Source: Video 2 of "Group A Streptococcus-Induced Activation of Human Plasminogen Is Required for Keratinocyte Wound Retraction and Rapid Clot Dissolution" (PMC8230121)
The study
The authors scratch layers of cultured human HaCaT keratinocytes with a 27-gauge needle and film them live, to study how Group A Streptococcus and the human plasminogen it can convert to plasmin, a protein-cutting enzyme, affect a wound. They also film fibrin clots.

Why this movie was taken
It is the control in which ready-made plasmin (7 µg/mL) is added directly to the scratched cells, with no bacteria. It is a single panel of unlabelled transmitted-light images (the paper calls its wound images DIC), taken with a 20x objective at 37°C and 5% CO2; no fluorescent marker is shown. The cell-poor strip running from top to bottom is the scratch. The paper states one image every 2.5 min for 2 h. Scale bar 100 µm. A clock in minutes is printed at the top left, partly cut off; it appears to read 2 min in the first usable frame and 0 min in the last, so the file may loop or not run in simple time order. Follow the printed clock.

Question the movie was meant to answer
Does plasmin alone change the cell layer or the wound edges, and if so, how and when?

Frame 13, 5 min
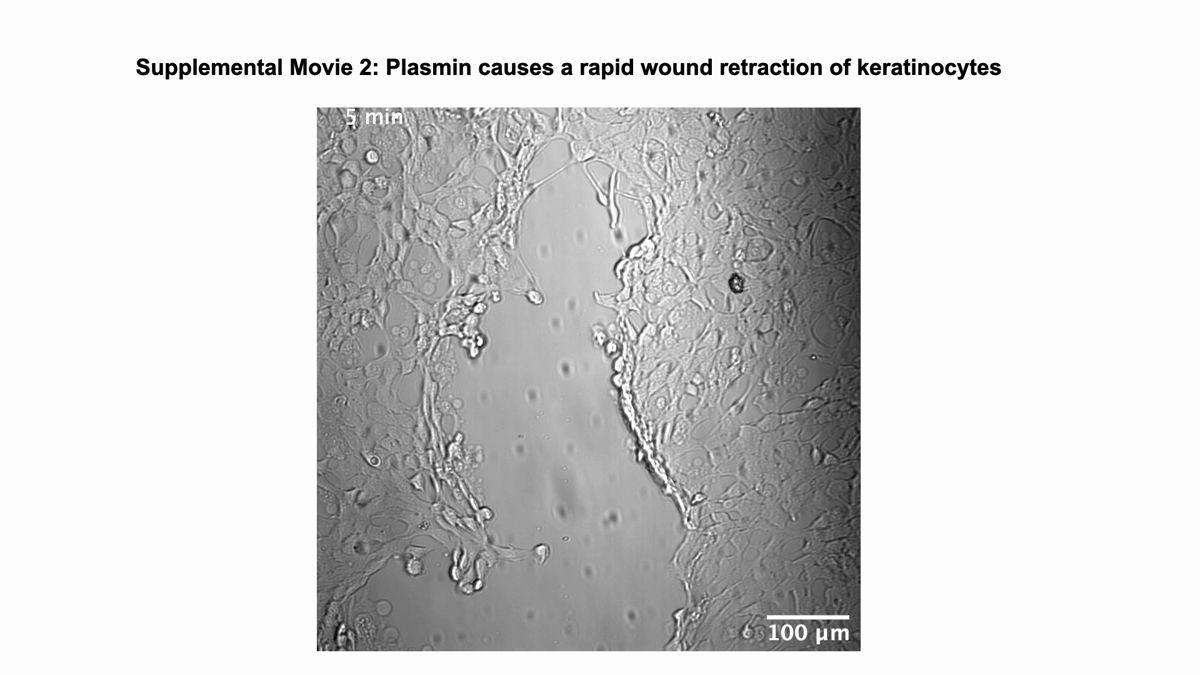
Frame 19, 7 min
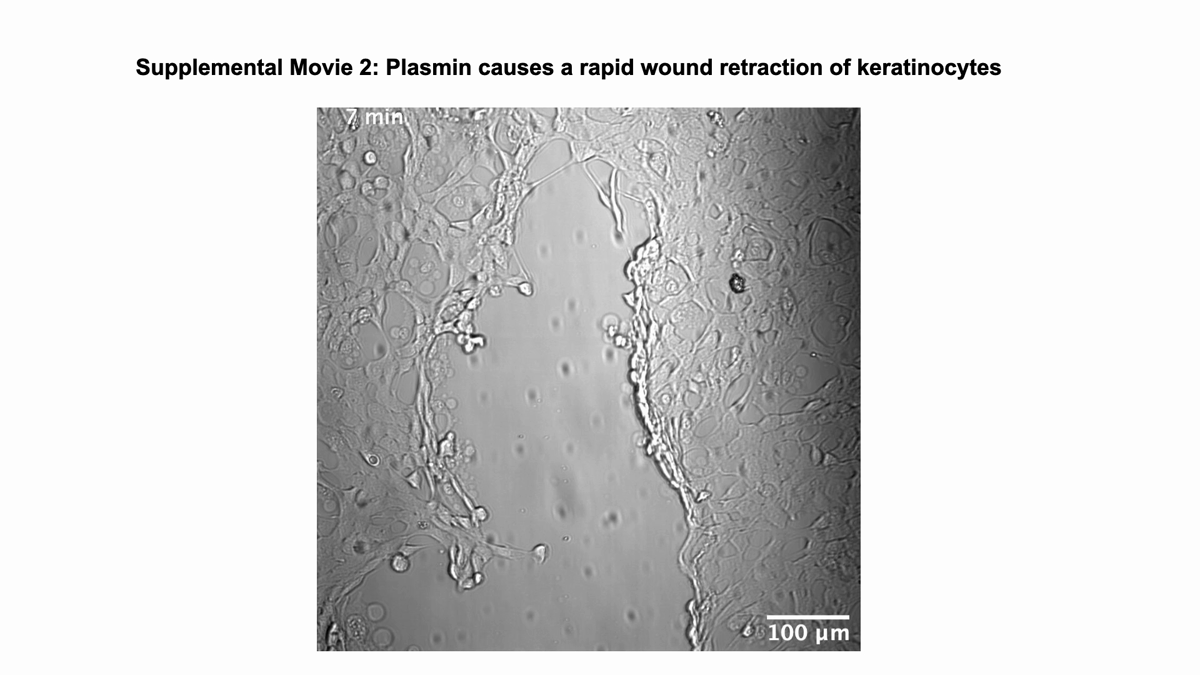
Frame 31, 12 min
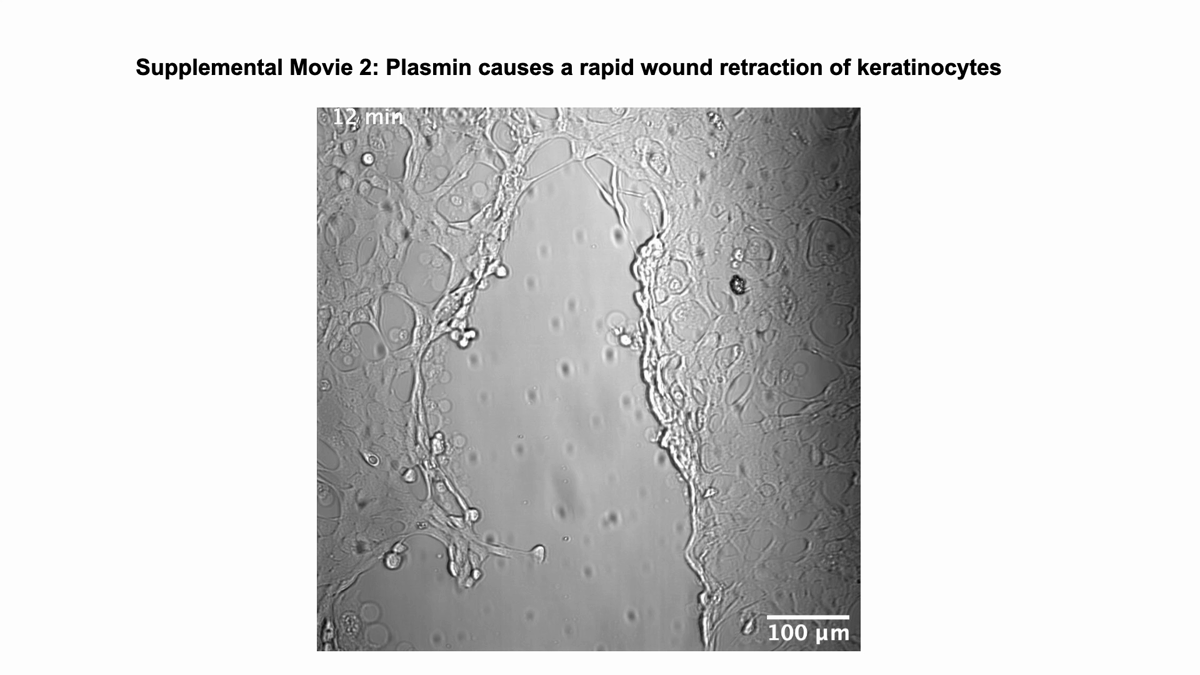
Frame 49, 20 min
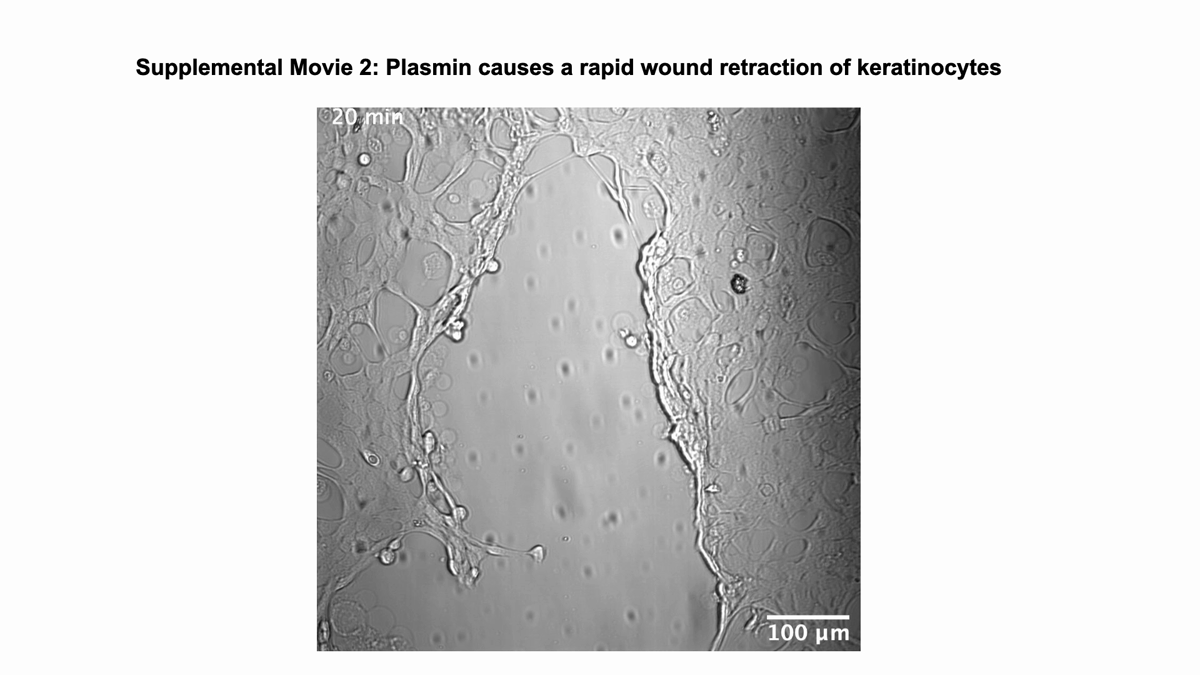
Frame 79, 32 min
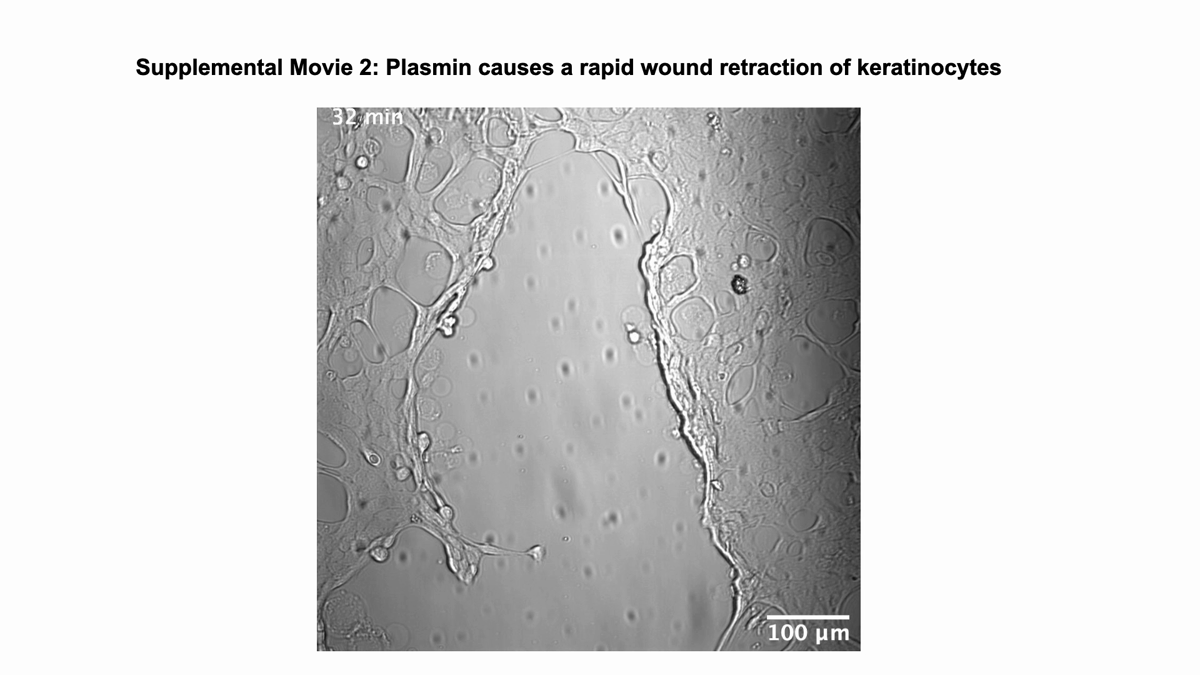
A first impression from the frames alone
Dying or dead remnants mostly stay fixed to the dish while the intact, connected sheet slides away. Seen: pale granular discs and blistered cells keep their places for tens of minutes to about 2 h while neighbouring joined cells retract by up to about 150 µm. Only a few discs come loose, after about 100 min. Known: plasmin can cut matrix proteins, and contraction needs a living, actomyosin-competent cell. Inference: if plasmin simply dissolved the matrix under every cell, the unsupported remnants should wash off early. Their persistence suggests that retraction needs pulling by connected cells, with grip only partly weakened. This bears on the cutting-versus-contraction question the notes leave open. The caveat is that remnants feel little force, so weak residual attachment may be enough to hold them.

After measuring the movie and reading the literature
Blistered cell remnants persist while tissue retreats
When plasmin makes a scratched skin-cell layer pull back, blistered, dead-looking remnants persist on the dish for up to two hours, but after 12.5 minutes only 5 of 11 moved less than the tissue around them, so their staying put does not tell us how plasmin works.

The test that matters most went against the claim. If blistered remnants stay fixed while the sheet slides away, they should move less than the tissue around them. Comparing each with a regular grid of tracked tissue patches nearby, only 5 of 11 moved less than the local median between 12.5 and 120 min, and only two clearly so. My earlier hand-picked landmarks, mostly near the margins, had suggested a difference (medians 18.5 and 33.6 µm), but margins are where the sheet moves most. The grid drops the fastest patches, so it is conservative.

What is real: pale, granular or smooth round bodies lie on the vacated bed and in the spaces behind both margins, and the 11 selected could be followed to two hours. The left margin leaves some of them behind. Drift is excluded. But several are carried while joined, loosening begins at about 65-90 min rather than after 100, and much of the retraction is over before bed remnants can be recognised.

The inference is not supported. The dish is not rinsed, so a body that is barely attached would stay too. Round bodies persist in the bacterial retraction movie, and cells, clumps or debris persist in three of three opened controls that do not retract. Cutting of the matrix, pulling by cells, or both, would look alike here. One intact-looking cell, joined to the sheet by a stretched tether, also stayed put, to within a pixel from 12.5 to 90 min, and became a pale disc only at about 95-107 min.

The order of events is mixed. Of nine cells examined, four appear isolated or anchored before turning into discs, four already carry blebs when their space opens at 2.5-5 min, and one is ambiguous. So anchored-then-dying and damaged-then-left are both open. Death, adhesion and tension are inferred; no dye, stain or force measurement exists for this movie.

The paper plots only wound width. Its plasmin integrin images are labelled 0 h and identify no remnants, and its permeability assay did not use plasmin alone. The nearest known work I opened explains protease-driven retraction as weakened bonds plus cell pre-stress, in single fibroblasts. What is left is a description of persistent remnants in one movie. I prefer uneven residual adhesion in a tense sheet, at about 45%, with prior damage a serious rival. A viability dye, gentle flow and a myosin inhibitor would decide it.

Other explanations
(a) First reader's: dead cells stay because they cannot contract, so retraction needs pulling with grip only partly lost. FOR: bed remnants are left behind by the margin; hand-picked margin landmarks move more. AGAINST: 5 of 11 in the local test; 1 connected intact-looking cell stayed; plain matrix cutting in still medium predicts persistence too. About 0.1 as the mechanism shown by this evidence; that contraction contributes to retraction is plausible on other grounds but untested.
(b) Scratch- or wash-damaged cells, blistering independently of plasmin. FOR: 4 of 9 bleb by 2.5-5 min. AGAINST: G, H, M and the tethered cell change later; no clear equivalents seen by eye in three controls (low-power check). About 0.3, probably true for a subset.
(c) Unloaded debris resting or sticking non-specifically. FOR: debris persists in Video 1 and in 3 of 3 controls. AGAINST: the tethered cell appears to bear tension. Contributes, about 0.4, not exclusive.
(d) Plasmin directly injures some cells. Untested; the paper's permeability assay did not use plasmin alone. About 0.15.
(e) Drift, focus, duplicate frames: excluded as a cause of the positions.

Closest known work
Nearest opened: PMC4157833 (passages): trypsin de-adhesion of single fibroblasts; protease-weakened bonds plus cell pre-stress, force-dependent bond breakage, blebbistatin removes the stiffness effect, uneven bonds cause translation. Same: protease plus tension. Differs: no sheet, no plasmin, no remnants. What is left as new: only the description of persistent blistered remnants in one plasmin-treated sheet, and one anchored-then-ghost cell; no new mechanism.
PMC8230121 (opened): same movie, retraction only.
Not opened, abstracts in search: PMC3568866 (plasmin/PAR1 retraction and detachment of glia); PMC13370384 (contractility and contact rupture under stretch); PMC2486324 (plasmin and keratinocyte migration).

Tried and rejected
'Remnants are immobile': rejected. 'Remnants generally move less than nearby sheet after 12.5 min': not supported, 5 of 11, although the hand-picked margin landmarks had suggested it. Drift and repeated frames excluded. Gap mask for dating when each remnant was uncovered: rejected, it stopped short of remnants and failed at the bottom of clock 0. Row-wise margin detection unreliable on several rows. Automatic bleb diameters non-monotonic for E, C, L and J, so no growth rate is claimed; only the corner bleb rose steadily (17, 21, 28 µm at 2.5, 5, 12.5 min). Video 1 body r2 tracked poorly. Controls checked for remnants only by eye. First script failed on a missing module.

